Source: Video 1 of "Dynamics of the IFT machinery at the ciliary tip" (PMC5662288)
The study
The authors use live fluorescence imaging of the green alga Chlamydomonas reinhardtii to study intraflagellar transport (IFT), in which protein complexes grouped into "trains" are carried by motor proteins within the flagella. They ask how trains and motors are handled at the flagellar tip.

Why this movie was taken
It is the basic view by conventional imaging, without the selective photobleaching used in later movies. A living pf18 IFT27-GFP cell is stuck to the glass; pf18 flagella are paralysed and adhere readily to the surface. IFT27, a core component of IFT complex B, carries GFP, so bright signal (shown in greyscale) reports IFT complexes. Illumination is total internal reflection (TIR), which lights a layer about 300 nm deep near the coverslip. No drug treatment is mentioned. Single panel: the drawn green arrow marks the cell body and the two blue arrows mark the flagellar tips. Window 15.5 × 27.6 µm (about 0.106 µm per pixel); recorded at 10 frames per second and played in real time, with repeated frames in the file (about 45 distinct of 134). No clock is printed.

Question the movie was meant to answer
How does the IFT27-GFP signal behave over time along the flagella and at their ends?

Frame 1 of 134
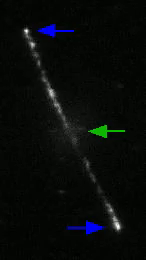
This Chlamydomonas cell maintains two flagella by intraflagellar transport, and IFT27-GFP shows where its IFT-B complexes are. From other work, trains assemble at the flagellar base, kinesin-2 carries them along the axonemal doublets to the tip at about 2 µm/s, and there they are remodelled before IFT dynein hauls them back at about 3 µm/s or faster. The trains deliver building material such as tubulin, which even full-length flagella need because their tips turn over constantly. The pf18 flagella cannot beat, so they lie flat on the glass within the thin TIR layer; the cell body, though rich in IFT protein, sits mostly above it and gives only a faint haze.

Each flagellum reaches roughly 11–12 µm from the cell body, about full length, so the cell is probably maintaining its flagella rather than growing them. IFT27 is distributed as uneven clumps along both shafts, as expected if many trains are in transit at once, and it is concentrated at both tips, where arriving trains probably pause before returning. The weaker proximal part of one flagellum may hold fewer trains or lie slightly farther from the glass. A single frame cannot reveal direction; the movie will test whether the clumps move while the tip pools persist.

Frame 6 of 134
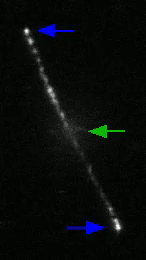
Kinesin-2 is probably carrying several IFT trains tipward, because some IFT27 clumps now have a readable direction. Over about 0.2 s of recording, a clump just short of one flagellar tip and the brightest mid-shaft clump of the same flagellum each advance roughly 0.3–0.5 µm toward the tip. A proximal train in the other flagellum also moves outward, by about 0.5 µm. These distances imply around 1.5–3 µm/s, bracketing the known anterograde speed, though so few frames give only rough values.

Between these clumps, IFT27 first blurs into a continuous stretch and then separates into beads, probably as closely spaced trains shift or cross. A faint spot about 1 µm baseward of the second flagellum's proximal train shifts about 0.4 µm toward the base within one 0.1 s step. This is a weak first candidate for a train driven by IFT dynein, whose speed in other Chlamydomonas work is about 3.6 µm/s (PMC7652414).

Both tips keep their IFT27 pools while trains move behind them. At the second flagellum's tip, another spot lies about 0.7 µm behind the pool. It has been there since the start and hardly moves, so it is probably a train already held at the tip rather than one just coming in.

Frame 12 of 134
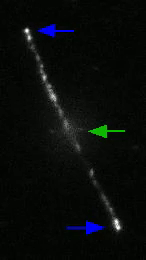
Kinesin-2 is probably still moving IFT trains outward in both flagella. Over about 0.2 s, the train just short of the first tip advances another 0.4 µm, near 2 µm/s, closing toward the tip pool without reaching it. In the second flagellum, a proximal train moves outward by about 0.3–0.4 µm. It stands out more as the stretch behind it empties of IFT27, and another clump follows from the base, so trains seem to enter at intervals. The faint spot that was moving baseward runs up to this following clump, which brightens. That fits a retrograde train crossing an outgoing one, although the spot cannot be told apart from the clump after they meet.

At mid-shaft of the first flagellum, the brightest point jumps about 0.8 µm toward the base, but no train makes that journey. The train that was brightest moves on tipward by about 0.4 µm and dims, while another arriving from the base advances about 0.5 µm into an IFT27 patch roughly 7.5 µm from the tip, which becomes the new maximum.

The second tip keeps its elongated pool. The spot noted behind it barely moves, which favours a train held at the tip over one already departing.

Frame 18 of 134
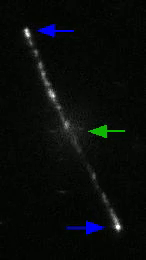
At the first flagellum's tip, kinesin-2 has probably delivered a train to the IFT-B pool. The IFT27 spot that lay about 0.8 µm behind the terminal one closes the distance over about 0.2 s until the two form a single short, bright patch. A fainter clump behind it, perhaps the next train, also moves tipward.

In the second flagellum, the proximal train advances nearly 0.5 µm, still above 2 µm/s. Farther out, a faint IFT27 spot moves the other way, from about 2.7 to 3.5 µm behind the tip, near 4 µm/s, and passes an outgoing bead. IFT dynein is the likely motor, though the spot is weak. At this tip, the elongated pool becomes compact, while IFT27 increases in the shaft just behind it. The trailing spot may have joined the pool, or some IFT-B may have left for the base with dynein; the overlap does not allow a choice.

The brightest mid-shaft stretch of the first flagellum hardly moves, although the train that entered it was travelling at kinesin-2 speed. Some IFT27 there is probably not moving with the trains.

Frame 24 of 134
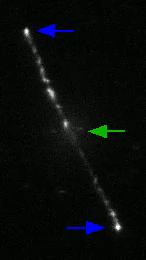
Kinesin-2 is probably carrying a whole file of trains outward in the first flagellum. Its distal IFT27 beads keep their order and advance about 0.3–0.4 µm in about 0.2 s, near 2 µm/s, as expected of similar motors on a shared track. The train delivered to the tip there has merged completely, leaving one compact IFT-B pool.

The brightest mid-shaft stretch of this flagellum widens tipward but stays in place overall, as expected if a moving train overlaps IFT27 held there. Just tipward of it, two IFT27 spots now lie side by side, perhaps on opposite sides of the axoneme. The spot at the cell body brightens and barely moves, suggesting IFT proteins gathered near the flagellar base.

In the second flagellum, the proximal train advances another 0.4–0.5 µm. The faint baseward spot continues toward it, from about 3.5 to 4.4 µm behind the tip, still near dynein speed. Nearer the tip, a spot separates from the pool and stands about 1.4 µm behind it. This could be IFT-B beginning its return with dynein, but an arriving train would look the same.

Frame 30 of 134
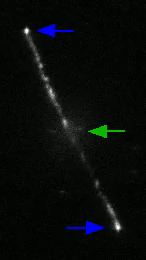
Kinesin-2 is probably still carrying IFT trains outward, but the trains do not all move alike. In the first flagellum, one distal train advances about 0.4–0.5 µm over roughly 0.2 s, while the next one ahead covers only about half to two thirds of that, so the file I described as moving in step is less uniform than I thought. The side-by-side IFT27 spots behind them hardly move, and the brightest mid-shaft stretch stays put while it dims and spreads along the axoneme. Slowed trains resuming travel could do this, as could opposing trains separating.

In the second flagellum, the proximal train gains another 0.4–0.5 µm, and a fainter one nearer the base creeps outward. The faint baseward spot has now run into the proximal train about 5 µm behind the tip, so the two are probably crossing there.

The spot behind this flagellum's tip first stays in place, then spreads into a streak reaching baseward. A simple arrival should have closed on the tip, so that reading weakens; dynein-driven departure is possible, but an incoming train merging with the spot would look similar. Both tip pools persist.

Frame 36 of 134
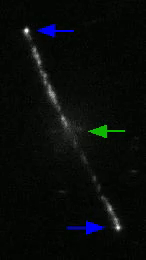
In the second flagellum, IFT trains have probably crossed in opposite directions. The IFT27 clump I took for one proximal train stretches, then splits: over about 0.2 s one part advances roughly 0.5 µm tipward, while the other moves about 0.6 µm toward the base. The train following from the base is still more than 2 µm away, so it cannot be the baseward part. The baseward part carries on along the line of the faint spot that ran into this train, at a similar 3–4 µm/s. A train carried home by IFT dynein explains the whole run well.

In the first flagellum, the side-by-side spots fall into line and advance about 0.4 µm, so whatever held them was brief. The spot beside the cell body extends outward at a similar pace, suggesting a train leaving rather than only a stationary basal store, as I proposed. The shaft just behind the tip empties as faint IFT27 shifts baseward from about 1.7 to 2.3 µm behind the tip, where outgoing trains are bunched. This may be a train leaving the tip, but it is faint. The mid-shaft accumulation and both tip pools persist.

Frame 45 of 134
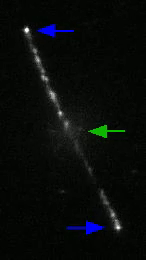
IFT dynein is probably carrying trains home in both flagella while kinesin-2 sends new ones out. In the second flagellum, the part that split off baseward keeps going, about 1.1 µm over roughly 0.3 s, near 3.7 µm/s, until it nears an outgoing train. In the first flagellum, an IFT27 peak moves baseward by a similar distance, from about 2.3 to 3.4 µm behind the tip, through beads that are heading outward. It continues the faint signal that left the shaft behind the tip, so a returning train is likely.

Near the first flagellum's base, the IFT27 spot beside the cell body sharpens into a separate train and advances about 0.6–0.7 µm, near 2 µm/s, while another spot remains behind it. This suggests that the base both holds IFT protein and launches trains.

The brightest mid-shaft patch stays in place and becomes more compact, so continuous tipward travel cannot explain it. Some IFT27 is probably held there while trains pass. Tipward of it, two spots again lie side by side, perhaps trains on different doublets.

In the second flagellum, a distal train advances about 0.7 µm and stops about 1.5 µm short of the tip pool. Both tip pools persist.

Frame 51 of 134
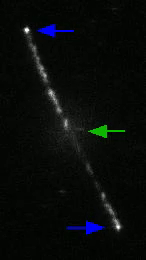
Kinesin-2 probably keeps feeding trains into both flagella while some IFT27 returns. In the first flagellum, the newly launched train advances about 0.35 µm over roughly 0.2 s, and the basal spot stays behind it, as a lasting store would. The brightest mid-shaft patch stays within about 0.2 µm of its place but trails signal toward that train. Farther out, the peak that has been moving baseward covers another 0.9–1 µm in two steps, at 4–5 µm/s, and runs into the side-by-side spots, which become staggered along the shaft. The run now spans about 0.5 s, so IFT dynein is the likely motor, although the peak passes through so many outgoing beads that its identity is not certain.

In the second flagellum, a train advances about 0.5 µm while faint IFT27 refills the gap behind it. The next train toward the base was too distant to reach it at kinesin-2 speed. The retrograde train, which reaches this outgoing train about 7 µm behind the tip, is a plausible source, but it can no longer be separated. The distal bead blurs into a continuous stretch. Both tip pools persist.

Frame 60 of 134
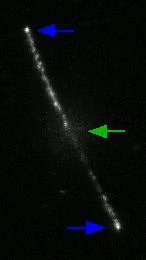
In the first flagellum, IFT trains are probably passing in opposite directions. Kinesin-2 carries the recently launched train about 0.7 µm farther out over roughly 0.3 s, near 2.5 µm/s, bringing it up behind the mid-shaft patch, which hardly moves. Ahead of the patch, an IFT27 peak shifts baseward to about 5.6 µm behind the tip, then the dark gap between it and the patch fills within a single 0.1 s step. Kinesin-2 alone would cover only about 0.2 µm in that time. The shift lies on the line of the baseward peak I have been following, so the returning train has probably entered the gap, though it cannot be separated from outgoing trains there. The basal spot persists, again suggesting a store.

In the second flagellum, a proximal train advances about 0.7 µm, while a distal bead barely moves and may be a slowed train or an overlap. The tip pool lengthens baseward: a train docking is likely, but IFT-B departing with dynein would look similar. The first tip stays compact.

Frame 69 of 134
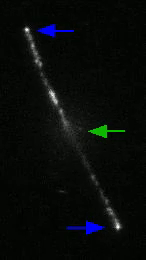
Kinesin-2 is probably still moving most trains in the first flagellum, while IFT27 builds up at mid-shaft. Over about 0.3 s, a train just out of the base and the side-by-side pair beyond the patch each advance nearly 0.6 µm, near 2 µm/s. The train already behind the patch makes only about half that distance. The patch stays put, so the two nearly merge into one bright cluster. The patch brightens while this train is still almost 1 µm behind it, so that train cannot supply the extra IFT27. The peak in the gap ahead has meanwhile moved close to the patch and disappeared, so the returning train has probably reached it. A brief local slowdown of the outgoing train is likely too. The shaft ahead thins as the pair moves on.

The basal spot holds at first, then fades into a diffuse streak, so it may be a store that varies as trains leave rather than the steady one I described.

In the second flagellum, the distal bead pauses, then moves about 0.5 µm tipward while dimming, which favours a slowed train resuming travel. The lengthened tip pool becomes compact again, consistent with docking, but some departure of IFT-B is not excluded. Both tips retain IFT27.

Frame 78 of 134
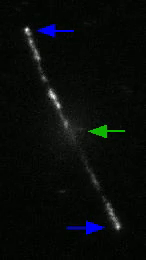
Kinesin-2 probably carries one outgoing train into the mid-shaft IFT27 patch of the first flagellum while another comes up behind. Over about 0.3 s, the nearer train closes the last few tenths of a micrometre and overlaps the patch, which fuses into one elongated peak. The next train advances roughly 0.7–0.8 µm, above 2 µm/s, and joins the basal end of the cluster as it resolves into beads. The patch itself does not move, so the brightening can come from trains overlapping a stationary store and need not be a queue.

Tipward of it, a faint train sharpens and moves outward by about 0.6 µm, leaving a dark gap. The side-by-side pair beyond lines up and moves about 0.8 µm tipward, and a second spot appears just behind the tip pool, probably an arriving train. The basal spot re-forms where it faded, supporting a store that varies.

In the second flagellum, a proximal train advances about 0.5 µm, mostly late in the interval. IFT27 brightens in the last 2–3 µm of shaft while the tip pool dims slightly. Dynein-driven departure could explain this, but so could trains slowing before the tip; no returning train can be followed.

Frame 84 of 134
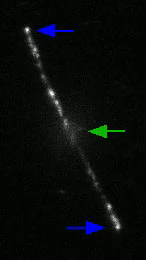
In the first flagellum, kinesin-2 is probably carrying a train through the mid-shaft patch, not simply packing trains behind it. Over about 0.2 s, the cluster's brightest IFT27 point shifts about 0.3 µm tipward and becomes more compact, while the bead at its basal end follows by roughly 0.3–0.4 µm. The train that merged into the patch therefore seems to be coming out of its tipward side, slightly slower than before. The faint train ahead creeps by less than 0.2 µm, so some slowing reaches beyond the patch. Behind the cluster, the shaft fills with IFT27 within about 0.1 s. The basal spot stays in place more than 1 µm away, too far for kinesin-2 in that time, so dynein-driven material is possible, but so is a faint train coming into view.

Farther out, the side-by-side pair advances about 0.25 µm in the last 0.1 s. The spot behind the tip pool is no longer separate and the tip is compact, which supports an arrival.

In the second flagellum, a bead sharpens about 2.4 µm short of the tip without clearly moving, and a gap separates it from the elongated tip pool. This favours trains bunching or pausing there; a return is still not shown at this tip.

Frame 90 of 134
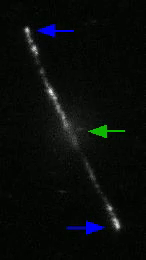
Kinesin-2 is probably carrying one train out of the mid-shaft patch in the first flagellum while the next closes in behind. The faint IFT27 train ahead, which had only been creeping, now covers about 0.3 µm in each of two 0.1 s steps, near 3 µm/s, so its slowing was temporary. The bright peak shifts another 0.2 µm tipward, and the bead behind gains about 0.5 µm on it. IFT27 now runs almost continuously from the patch to the cell body, with the basal spot blurring into this stretch. Closely spaced trains leaving the base could do this, and retrograde material could add to it.

The side-by-side pair advances little and tightens into one cluster just over 2 µm short of the tip, close to where trains bunched earlier.

In the second flagellum, a faint IFT27 spot moves baseward from about 6.6 to 7.4 µm behind the tip, near 4 µm/s, past outgoing material; IFT dynein probably drives it, though it is weak. The distal bead creeps about 0.2 µm tipward and dims, while the elongated tip pool draws in toward the end, favouring docking over departure. IFT27 also brightens near this flagellum's base, perhaps as trains assemble there.

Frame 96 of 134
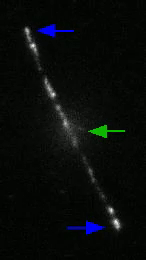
Kinesin-2 is probably carrying two trains in succession across the mid-shaft patch of the first flagellum. The one that crossed first now runs out beyond the patch, so the former peak stretches tipward into a streak about 6–6.7 µm behind the tip. The bead behind advances about 0.4 µm over roughly 0.2 s, near 2 µm/s, and becomes the brightest point as it overlaps the patch. Neither train has been stopped there. A gap opens behind because the next IFT27 bead barely moves; it may be stalled, or a retrograde train crossing there could hold that peak in place. Ahead, the faint train blurs and is hard to follow, while another gap opens in front of the streak.

The side-by-side cluster, which had nearly stopped, resumes at 1.5–2 µm/s. IFT27 fills in between it and the tip pool, consistent with either arrival or departure.

In the second flagellum, the distal bead moves about 0.2–0.3 µm tipward and brightens, reversing its dimming, so trains may be gathering there. The tip pool shortens, with its brightest point about 0.5 µm behind the very end, as a train settling into the pool would give; a train starting back is not excluded. The basal spot is distinct again.

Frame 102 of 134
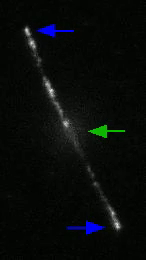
In the first flagellum, opposing IFT trains are probably meeting ahead of the mid-shaft cluster. Two faint IFT27 spots, about 1 µm apart, give way within one 0.1 s step to a single clump between them. The distal one would have travelled about 0.4 µm baseward, near 4 µm/s and fitting IFT dynein, but one step cannot prove its identity. The cluster's brightest point moves about 0.4 µm tipward in the same step, and its leading train has gained about 0.3–0.4 µm over the whole interval. The second train is therefore leaving the patch behind the first. Behind it, the shaft fills and the basal spot sharpens in place, as an accumulating store would. The former side-by-side pair spreads, then re-forms about 0.3 µm farther out.

In the second flagellum, the distal bead moves about 0.3–0.4 µm tipward, and its gap to the tip pool fills as both dim. Arrival is likely, but dimming leaves room for IFT-B departing too. The signal near its base fades, possibly as trains leave.

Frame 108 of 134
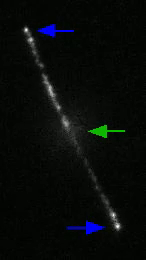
In the first flagellum, IFT dynein is probably carrying a train home. The faint IFT27 clump ahead of the mid-shaft cluster moves baseward in two successive steps, about 0.6 µm over roughly 0.2 s, near 3 µm/s. It continues the baseward move suspected in my last note, which makes a retrograde train the best reading, though merging with another train leaves its origin uncertain. In the second flagellum, a fainter spot also moves baseward, from about 6.8 to 7.7 µm behind the tip, at about 4 µm/s, so return traffic is probably running in both flagella.

Other trains move the opposite way. The former side-by-side pair tightens and gains about 0.4 µm toward the compact tip pool, while the bead behind the cluster advances nearly 0.5 µm, both near kinesin-2 speed. The two trains that crossed the patch advance only about 0.2 µm and form a smoother streak with it. The basal spot lengthens outward while staying in place, perhaps as another train forms.

In the second flagellum, the distal bead moves slightly, then holds about 1.3 µm short of the tip and sharpens while the gap reopens. The arrival I thought likely has not happened; a slowed train or overlap near the tip fits better. Behind it, a dimming train advances about 0.4 µm.

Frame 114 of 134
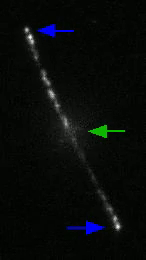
In the first flagellum, the two trains that crossed the mid-shaft patch have probably pulled clear of it. The cluster splits: its leading part resolves into IFT27 peaks about 5.5 and 6 µm behind the tip, each roughly 0.5–0.7 µm farther out than before, while the patch reappears where it has always been, about 7.3 µm behind the tip. The brightest point thus shifts baseward only because the outgoing trains no longer cover the patch. The likely retrograde train moves baseward again, about 0.4 µm in the first 0.1 s step, then disappears as a dark gap opens and the cluster's leading end brightens. That extends its run and strengthens the dynein reading; it has probably met the outgoing trains, although it cannot be followed through them.

Nearer the tip, the tight cluster resolves into two spots again. Its leading spot advances about 0.2–0.3 µm while still separate from the tip pool. The basal spot stays put but dims.

In the second flagellum, the distal bead ends its hold, moving about 0.4 µm to within 1 µm of the tip while dimming, close to kinesin-2 speed. This suggests a slowed train resuming its approach; docking is not yet visible.

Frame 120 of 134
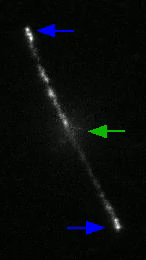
Kinesin-2 is probably bringing trains to both tips, where they begin to dock. In the first flagellum, the pair of IFT27 spots behind the tip advances together by about 0.35–0.4 µm over roughly 0.2 s, near 2 µm/s. The leading spot now nearly touches the tip pool. In the second flagellum, the distal bead moves about 0.2–0.3 µm tipward and joins the pool into an elongated patch, so the docking I was waiting for is probably under way. The signal behind it brightens and dims without moving, as overlapping trains might.

The mid-shaft patch of the first flagellum stays within 0.2 µm of its place as a separate, compact spot, while the two trains that crossed it advance by about 0.4–0.5 µm, near 2 µm/s. Because the patch is still bright without them, it probably contains IFT27 that is held there. A faint spot appears briefly beyond the leading train, then cannot be followed, so the likely retrograde train gains no further support. Behind the patch, the bead blurs into an almost continuous stretch reaching the persistent basal spot, probably because trains are closely spaced there.

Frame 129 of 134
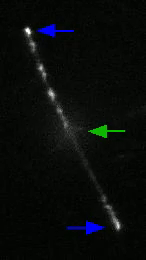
At the first flagellum's tip, kinesin-2 has probably finished delivering the leading train and much of the trailing one, and some IFT-B is probably leaving. The nearly touching IFT27 spots smear into the tip pool, which shortens and brightens clearly. A separate spot then appears about 1.4 µm behind the tip and, in the last 0.1 s step, shifts baseward to about 1.6 µm, with a tail reaching beyond 2 µm. The trailing train was already closer to the tip than this and heading outward, so dynein-driven return fits better, though an overlap could also produce the spot.

Farther back, the two trains that crossed the mid-shaft patch advance roughly 0.6–0.7 µm over about 0.3 s, near kinesin-2 speed, while the patch stays in place and the signal between them thins. Trains therefore leave an accumulation that persists. The streak behind the patch resolves into a bead and a dimmer basal spot.

In the second flagellum, the docked bead merges with the tip pool, which then lengthens baseward again. Another arrival or a departure could explain this. Behind it, a train advances from about 3.7 to 3.2 µm short of the tip, somewhat below 2 µm/s.

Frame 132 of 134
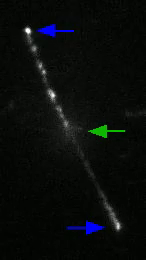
Kinesin-2 is probably still moving trains tipward in the first flagellum. Over about 0.1 s, the two IFT27 beads that left the mid-shaft patch advance together by about 0.2–0.3 µm, keeping their spacing, and the bead behind the patch gains about 0.2 µm. Both are near anterograde speed, given one step. The patch stays within about 0.2 µm of its place and brightens, so the accumulation outlasts the trains leaving it. The basal spot brightens again in place, supporting a varying store.

The suspected departing train near the first tip gains support. Its elongated patch becomes a compact spot about 2.1 µm from the tip, some 0.5 µm farther baseward, with fainter IFT27 left tipward of it. Together with the previous steps this gives a baseward run at about 3–3.5 µm/s, as IFT dynein would produce. Two overlapping trains separating remain possible over so few frames.

In the second flagellum, the distal beads blur into a continuous stretch and the tip pool becomes compact, so neither arrival nor departure is settled there. Both tips keep IFT27 while the shafts rearrange.

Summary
IFT keeps a flagellum supplied: from other work, kinesin-2 carries trains from base to tip, where they are remodelled before IFT dynein returns them. This movie covers about 4.5 s of that traffic, as reported by IFT27-GFP. Both flagella keep their length, about 11–12 µm, and the cell does not glide, while IFT27 rearranges along their shafts.

Beads moving tipward at about 2 µm/s appear throughout, as expected of kinesin-2. One can be followed in the second flagellum from about 7 µm short of the tip at the start until it docks near 4.1 s. A train joins the first flagellum's tip pool at about 0.6 s, and a pair does so near 4.2 s; between these events that pool dims, then nearly doubles in signal as the pair docks. Another train leaves the first flagellum's base at about 1 s, reaches a bright mid-shaft patch near 2.4 s and comes out of its far side by about 3 s, with a second train following. The patch stays in place, so trains cross it and do not pile up behind it. Fainter beads run the other way at about 3–4.5 µm/s in both flagella, as expected of IFT dynein, and cross outgoing trains on the way.

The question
The movie answers the question in good part. Along the shafts, IFT27 forms many closely spaced trains; tipward movement at about 2 µm/s is clear (frames 6–24, 36–60 and 114–120). Baseward movement is fainter but well supported when steps are linked over many frames: in the second flagellum a train runs from about 3 to 7 µm behind the tip (frames 12–48, about 3.6 µm/s), splitting visibly from an outgoing train at frame 36. In the first flagellum similar runs appear in frames 33–57 and 96–111. These speeds match those measured elsewhere in Chlamydomonas, about 2.1 and 3.6 µm/s (PMC7652414). At the ends, IFT27 stays concentrated in every frame shown (1, 30, 69, 102, 132). Arrivals are fairly convincing (frames 12–18 and 114–129). Departures are probable, not proven: one behind the second tip at frames 18–42, one behind the first at frames 126–132. Because all trains glow and overlap, the movie cannot show which arriving train supplies which returning one, how long material stays at the tip, or whether trains break up there.

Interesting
1. Mid-shaft patch, first flagellum. IFT27 peaks about 3.5 µm from the basal spot throughout, and remains a separate bright spot after passing trains have left it (frames 114–129). Held material therefore fits better than a queue or a segment that merely lies closer to the glass, which would be bright only while trains pass. In adhering pf18 cells, IFT trains can pause by gripping the glass through the membrane glycoprotein FMG1-B (PMC3679542), so this may be one or more paused trains. The persistence is clear, the cause uncertain. Bleach the patch and follow its recovery, or lower external calcium, which reduces pausing in that study.

2. Opposing trains pass without stopping. The returning train at frame 36 keeps its speed through the crossing. From other work, anterograde and retrograde trains use different tubules of each doublet, and jams are not seen in normal flagella (PMC11770126). The movie agrees but cannot resolve the tracks. Two-colour imaging of single trains would test it.

3. Slowing short of the second tip. The train followed there averages about 2.2 µm/s over its first 1.5 s, then about 1.4 µm/s over its last 4 µm, with brief holds. Trains may slow near the end, but this is one train, overlaps can bend its path, and another train kept near 2 µm/s to about 3 µm from the tip. Confidence is moderate to low. Bleach the distal flagellum, follow single entering trains, and measure their speed against distance from the tip.

4. Spot near the first flagellum's base. It fades and re-forms in place, and trains leave from it. From other work, trains queue at the base before release (PMC5451262), so its filling could reflect that queue; overlapping trains or focus are alternatives. Longer recordings could test whether its dimming coincides with launches.

